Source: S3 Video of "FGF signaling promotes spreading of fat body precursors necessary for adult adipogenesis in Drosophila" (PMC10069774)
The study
The authors ask where the adult fat body (adipose tissue) of Drosophila comes from, by live imaging and genetic manipulation of pupae during metamorphosis.

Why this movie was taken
It is part of the basic description of cells studied as candidate adult fat body precursors, in OK6>GFP pupae without further manipulation. White is GFP driven by OK6-GAL4. Pupae were removed from the pupal case and imaged by confocal microscopy (10x objective, 23 °C). Left: projection of about 62 planes, one stack every 4 min. Right, labelled "Cell trajectories": tracked cell positions (teal dots) and their paths (lines; colour code not stated). The paper cites this video for three recordings: ventral abdomen (30-40 h after puparium formation, APF), lateral abdomen (35-45 h APF; dorsal up, anterior left) and dorsal abdomen (48-56 h APF). The printed clock reads 30:00 h APF in the first frame and 56:00 h APF in the last, so time and view are not continuous; exactly where the views change is not known here. Scale not given.

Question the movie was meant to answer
How do the GFP-labelled cells behave in the pupal abdomen over time, and does their position, number or direction of movement change?

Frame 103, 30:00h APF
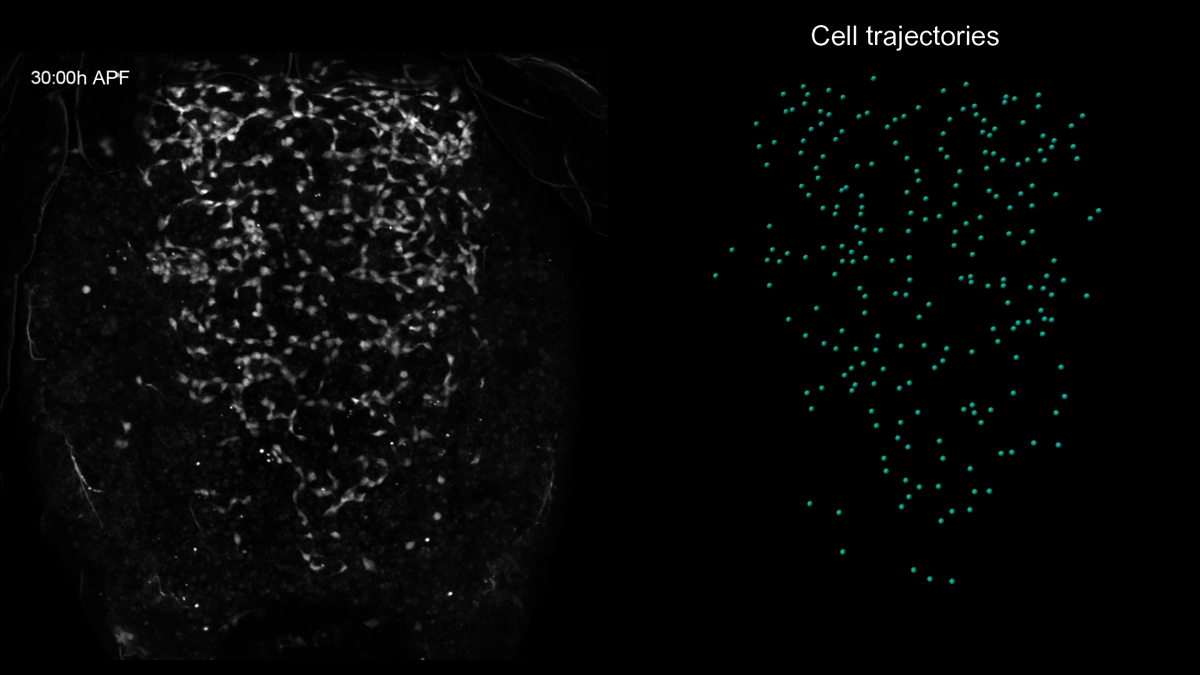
The abdomen of a fly pupa is being rebuilt here. In other work, the larval fat body has been shown to break up into loose, rounded cells that persist into the first days of adult life, when adult fat body replaces them (PMC1781494); the adult tissue, the store of lipid and glycogen and a metabolic and endocrine organ, forms anew. Meanwhile, histoblasts replace the larval epidermis, and blood cells circulate in the body cavity beneath. OK6-GAL4, best known as a motor neuron driver, here drives GFP in candidate adult fat precursors; GFP reports driver activity, not fat identity. Tracking them tests whether they travel actively, in which direction, and whether they multiply, as opposed to being carried by neighbouring tissue.

At 30 h APF, the precursors already populate the ventral abdomen as a couple of hundred or more separate small cells. Many are spindle-shaped or branched, with thin processes reaching neighbours in an open meshwork, a form typical of motile mesenchymal cells rather than a closed epithelium or mature fat lobes. They are densest at one end, probably the anterior, thin out toward the other, and are scarce on the flanks. That gradient fits spread from the anterior: in a companion recording of the same genotype, GFP cells appear first beside the thorax at about 18 h APF and reach progressively further back by 25 h. Some local origin is still possible, and the tracks here show only starting positions, so direction in this recording is unknown.

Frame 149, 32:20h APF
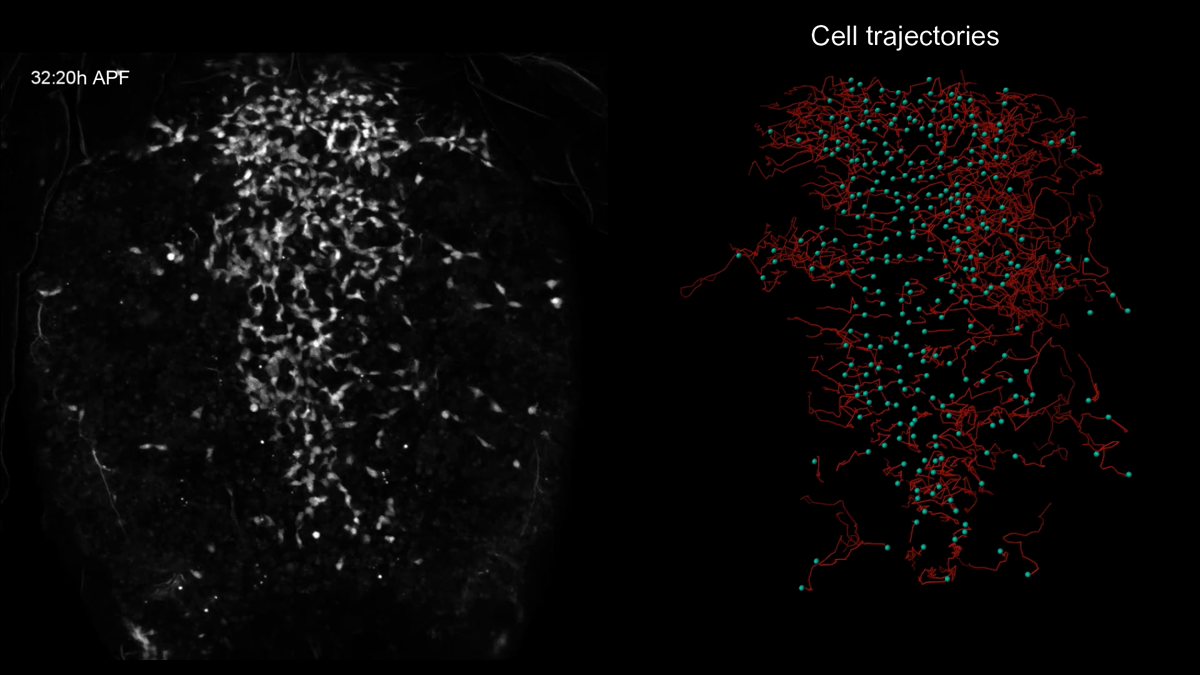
The precursors are actively rearranging: most converge on the ventral midline while a minority leave for the flanks. The broad meshwork barely changes for the first 40 minutes, then the edge cells begin to move, earlier on one side than the other. By 32:20 the population has condensed into a narrow, crowded central band and its midline gaps have filled. Convergence narrows the band, but cells are also added: tracked cells rise from about 217 to 282, and near the posterior flank a rounded cell separates into two by about 31:20. Division therefore contributes to the crowding, although cells picked up late by the tracking may inflate the count.

Thin structures on the flanks stay roughly in place, so the whole abdomen has not simply narrowed. Neighbouring cells near the edges move in opposite directions along jagged paths, which favours crawling over uniform drag, although contraction of a linked meshwork or movement of the tissue beneath could contribute. The outgoing cells follow each other in strands at a few levels, perhaps along segmentally repeated routes.

Movement is mainly transverse, so these tracks do not support ongoing spread from the anterior end during this interval, though earlier arrival from there remains possible. What attracts the cells is unknown.

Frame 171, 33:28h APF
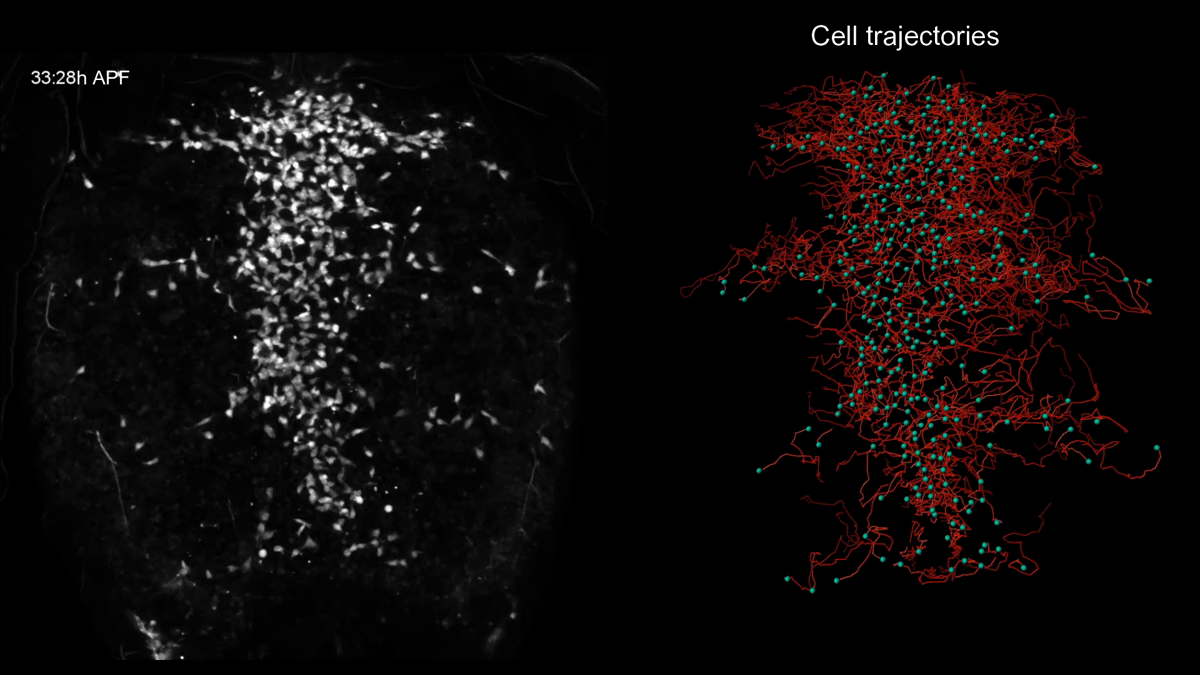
The precursors are still packing into the midline band, but more slowly than before, and they are changing shape as they do so. The branched meshwork seen at 32:20 is breaking up: most of its gaps close, and many cells become shorter, rounder and brighter, with fewer visible links to neighbours. Crowding and loss of long protrusions probably explain much of this, though the projection also overlaps cells at different depths. A meshwork that loosens while its cells keep shifting individually weakens the idea that contraction of a linked network drives convergence.

Meanwhile, more cells spread along the flanks, in single-file strands at about four roughly evenly spaced levels, including a new row near the posterior end of the band. This strengthens the case for segmentally repeated routes, whose guide is unseen.

The precursors also divide as they migrate. An isolated cell at the third flank level draws in its processes, stays round and bright for about 15 minutes, and stretches into two by about 33:10; another near the posterior end of the band rounds up and becomes a pair by about 32:45. Rounding here is thus partly mitotic, not only an effect of packing.

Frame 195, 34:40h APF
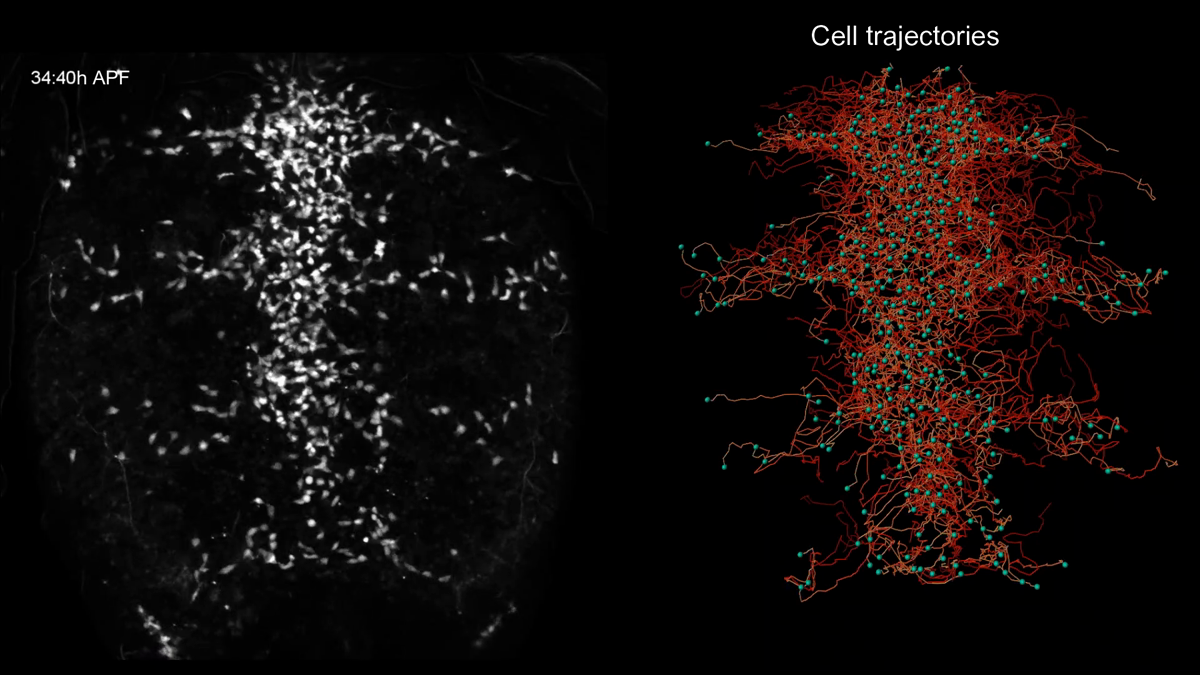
The precursors have shifted from mainly packing at the midline to also spreading outward. The central band narrows a little and keeps a crowded core, while the flank population grows markedly, roughly doubling at the second level. On both sides, strands at the first three levels lengthen and their leading cells approach the lateral edges. Near the posterior end, cells fan out into a lateral arc. The spaces between levels stay almost empty, so exit seems channelled; segmental muscles, nerves or epidermal borders could be the guide. The only labelled candidates are thin branched fibres near the lateral edges, probably motor axons since OK6-GAL4 is active in motor neurons, and these run mostly head to tail rather than along the strands.

The core does not visibly empty as cells leave. Continued convergence could replace them, and division does add cells: at the third flank level, a round, bright cell holds its shape for about 20 minutes and is two cells by 34:40, and similar round cells are scattered through band and flanks. Cells arriving from the lateral edges or newly detectable GFP could also add to the flank count.

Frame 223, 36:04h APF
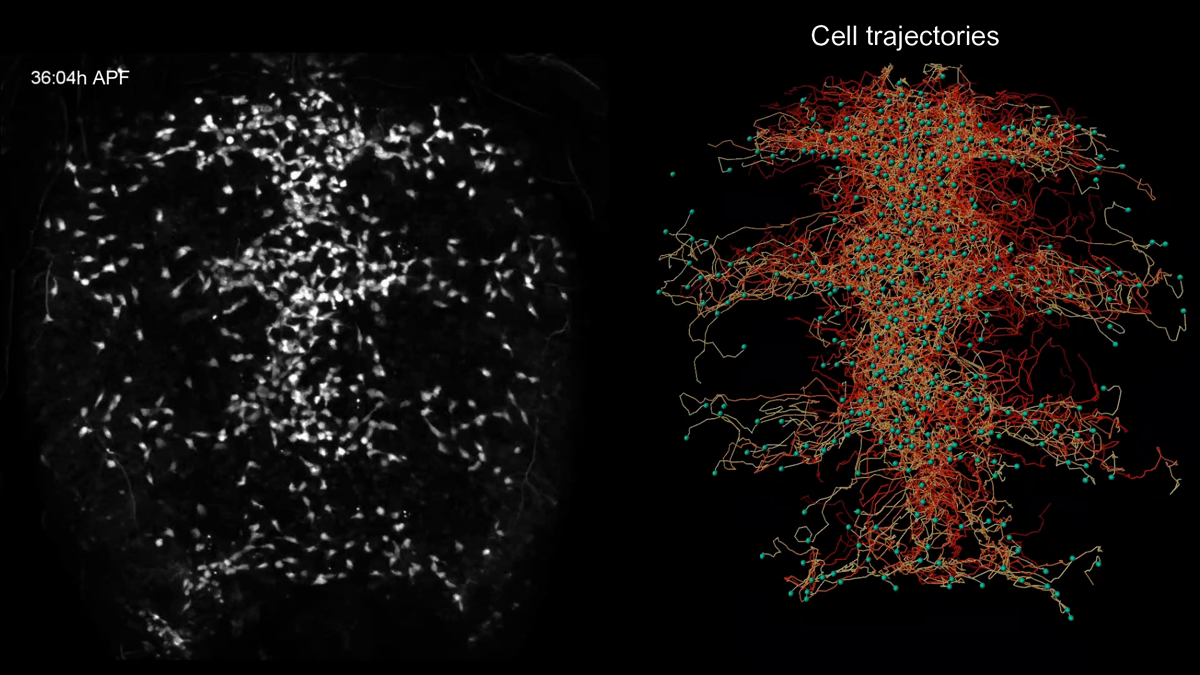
The precursors have switched from net packing to net dispersal, and the midline population is taking on a segmental pattern. The once continuous band now bulges into broad transverse clusters at the first three flank levels, with narrower necks between them. Behind the third level the midline thins markedly, while the most posterior cells form a crossbar from side to side. From about 35:20, small gaps reopen within the core and cells again look elongated and linked, so the rounded, packed state was temporary.

Near the lateral edges, cells no longer keep strictly to their rows: several tracks bend toward the head or tail, and scattered cells occupy the space between the first two levels. The guidance that channels exit therefore seems weaker there, while the space beside the midline remains largely empty. Mutual repulsion on contact could drive the spreading, as in other migratory cells, but a lateral attractant would also fit.

Division continues during dispersal: a round cell beside the first row becomes two by about 35:45. The authors' companion movie of this same pupa marks about 130 divisions between 30 and 36 h, in midline and flanks alike, while tracked cells here rise from about 217 to 384. Local division can therefore supply much of the increase.

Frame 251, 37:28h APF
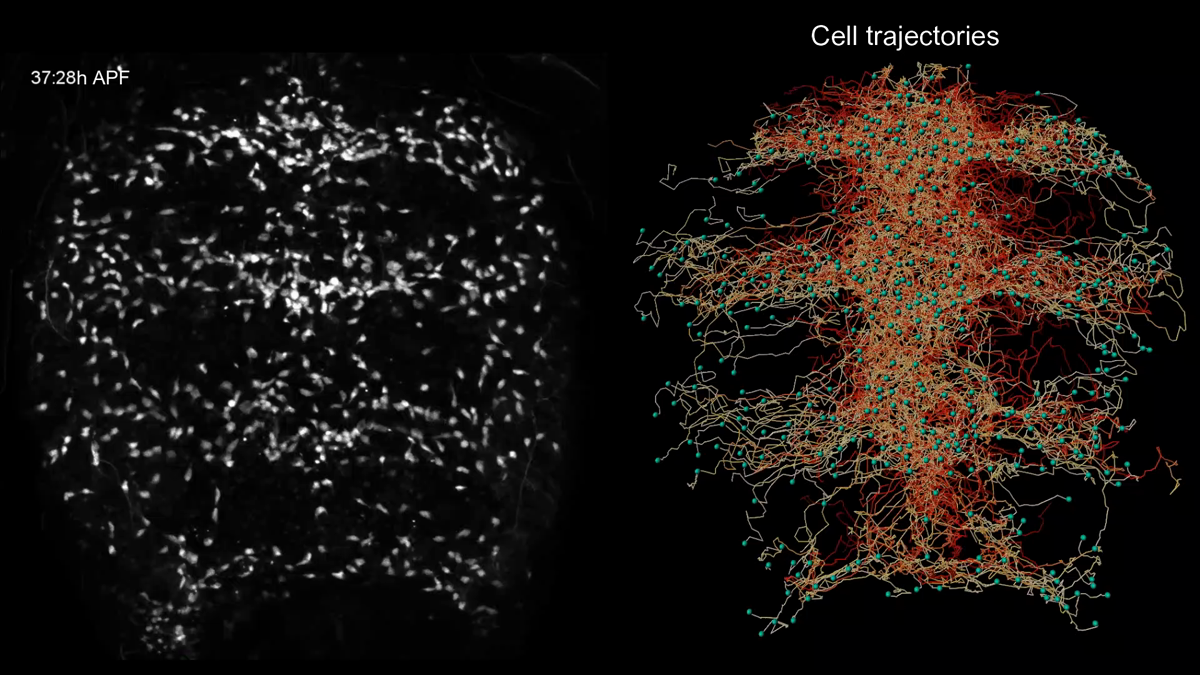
The precursors are now emptying the midline band and redistributing into a ladder: transverse rows at the segmental levels, joined along both flanks by columns of cells. The midline neck between the second and third levels breaks by about 36:44, and the one between the first and second thins more gradually, leaving only scattered cells by 37:28. Some neck cells seem to withdraw into the nearest row: a knot trailing behind the second level at 36:44 merges into it by 37:08. Clearing therefore probably combines movement along the body axis with lateral exit, and the core is no longer being replenished as fast as it loses cells.

At the lateral edges, more tracks turn toward head or tail, closing the gaps between levels, while the areas enclosed by the ladder stay sparse. Contact repulsion alone should fill those areas too, so local permissive or attractive paths, or barriers, probably also act; their identity is unseen. Division goes on alongside this redistribution: one flank cell near the second level rounds up and separates into two by about 36:50.

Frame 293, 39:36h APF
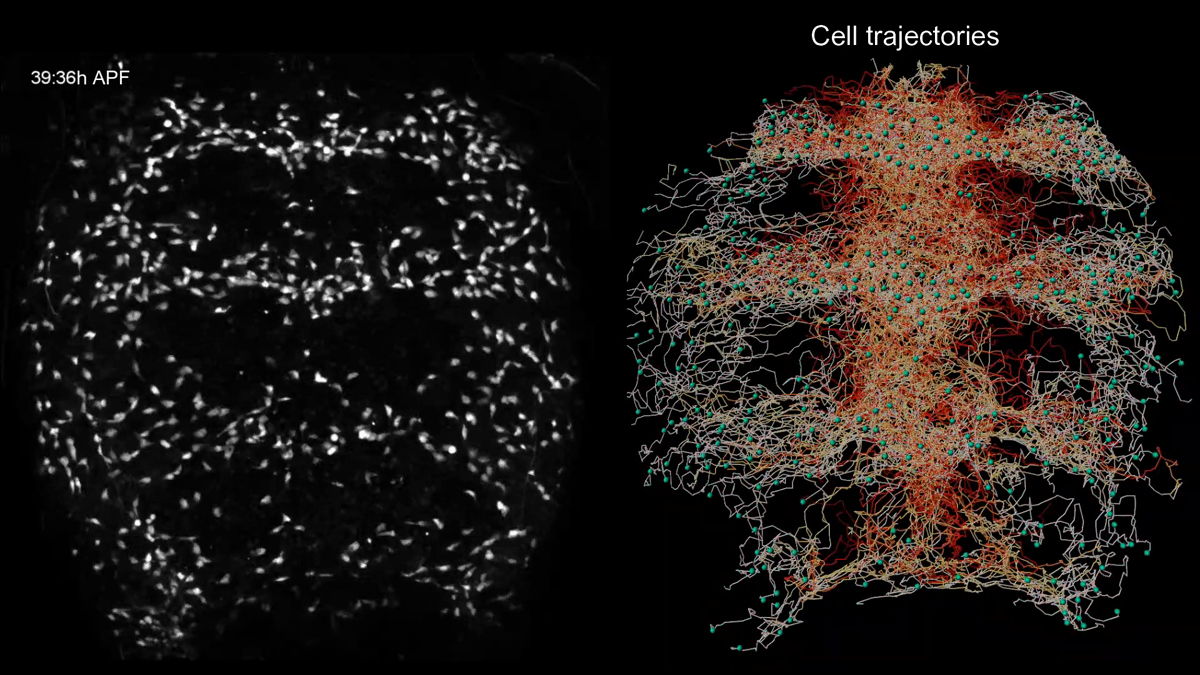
The precursors complete the ladder and even out along it: midline cells drain into rows and flanks, while the areas between rows become emptier still. The break between the second and third levels was not final, because a loose diagonal string of cells spans it again at 37:44, but it scatters by 38:08 and few cells remain there by 38:32. The central clump of the first row then thins into a narrower, more even line as the lateral corners and flank columns fill. The third row becomes looser, and the posterior crossbar is sparse.

The second row keeps an abrupt posterior edge, while cells spill from its anterior side, especially toward one flank. Symmetric mutual repulsion would not readily explain that; a barrier or adhesive boundary, perhaps at a segment border, might. Cells still look separate and mostly elongated, so this is migration and spacing rather than assembly of fat tissue. Cells still divide: one on the flank between the first two rows stays round from about 38:40 and is two by 39:06. Fewer cells are tracked than at 37:28, yet the total GFP area hardly falls, so this reflects ended tracks more than cell loss.

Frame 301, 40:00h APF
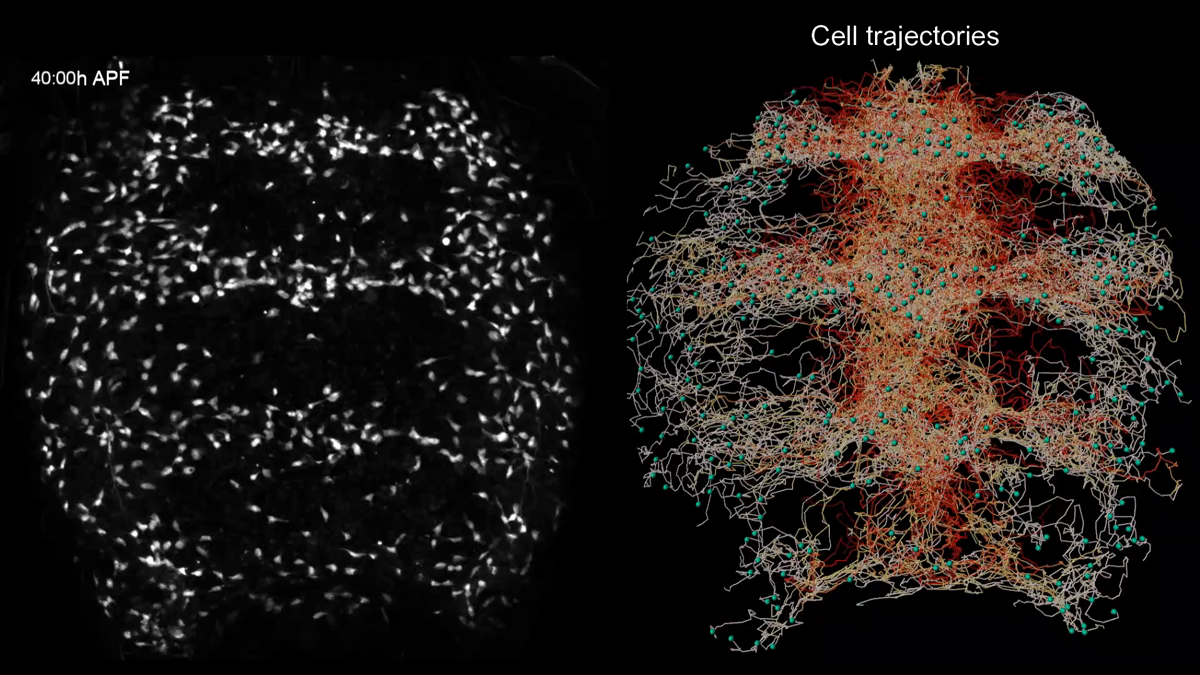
The precursors now hold the ladder rather than reshape it: the rows, flank columns and nearly empty areas between them persist, while individual cells keep changing position and shape. At the midline of the second row, cells extend posteriorly as a branched cluster at 39:48, but by 40:00 they form a compact group near the same edge. Such probing without net advance fits a boundary or poor substrate beyond the row, though neither is visible.

Round, bright cells keep appearing at different sites; by 40:00, several lie at the ends of the second row, where they were not evident before. Many are probably in mitosis: in the third row near the midline, a cell that was round from about 39:30 is two by 39:48. For those still round at 40:00, the outcome is not seen.

Over this ventral sequence, converging and then dispersing tracks with many turns support active, guided migration. The cells still look separate, with no sign yet of a continuous fat sheet.

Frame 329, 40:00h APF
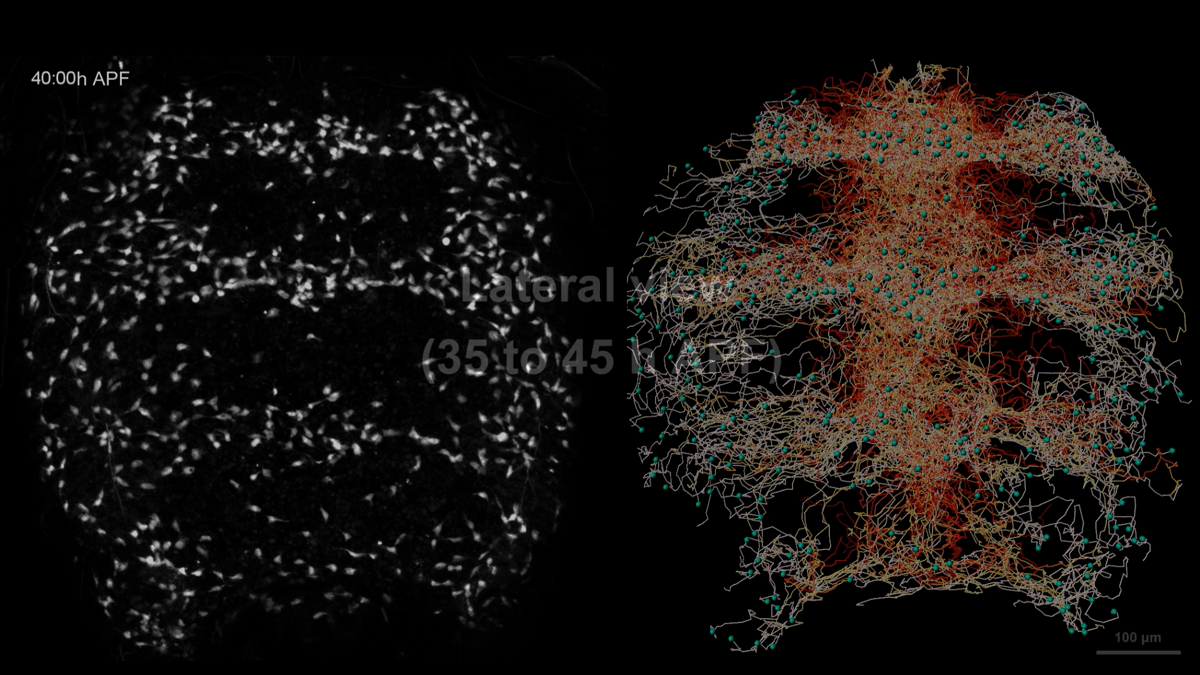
The precursors do nothing new here: the ventral recording is held at 40:00, so the unchanged cells and tracks are not evidence that migration has stopped.

The accumulated paths do summarise the journey. A dense trunk of tracks runs along the midline between the second and third rows, where few cells now remain, so precursors once crowded there and have since largely moved elsewhere. Tracks also cross parts of the now nearly empty areas beside the midline. Between the first and second rows, half or more of these paths were already laid down by 32:20, by cells converging on the midline; between the second and third rows, most were added later, by cells leaving or wandering. Those areas were therefore never impassable. This weakens the idea of a fixed barrier and favours guidance, or cell responsiveness, that changes with time.

The lateral recording announced next covers 35 to 45 h APF, overlapping this one, so it steps back in time rather than continuing from 40 h. It can test whether cells reaching the flanks stop there or continue dorsally.

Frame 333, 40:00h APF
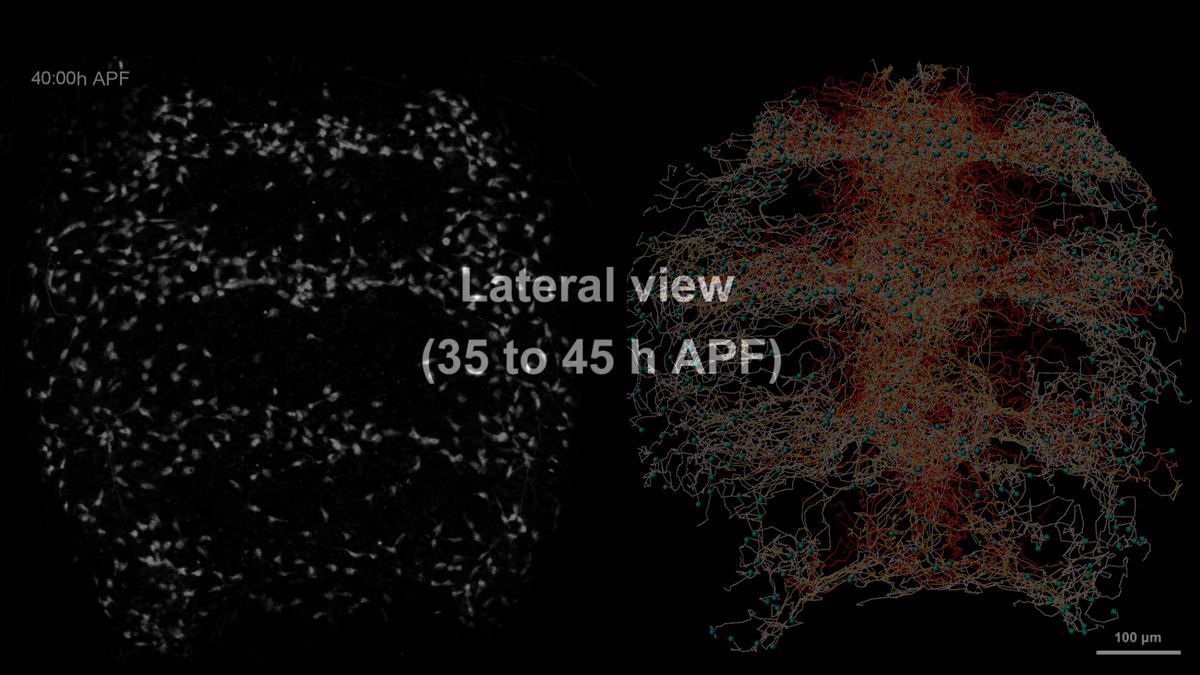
The precursors do not change here: every cell and track stays where it was at 40:00. The uniform dimming of GFP is the fade to the next recording, so it does not report cell death or loss of OK6-GAL4 activity.

The ventral recording therefore ends with separate precursors in segmental rows and flank columns, and leaves their fate at the lateral edges open. If those cells continue dorsally, the lateral recording should show tracks with net ventral-to-dorsal displacement and the dorsal side filling later. If the flank is a destination, cells should accumulate or jostle there without net advance. Because that recording starts at 35 h, it should catch the period when ventral cells were already dispersing outward, although it cannot by itself show that the same individual cells are being followed.

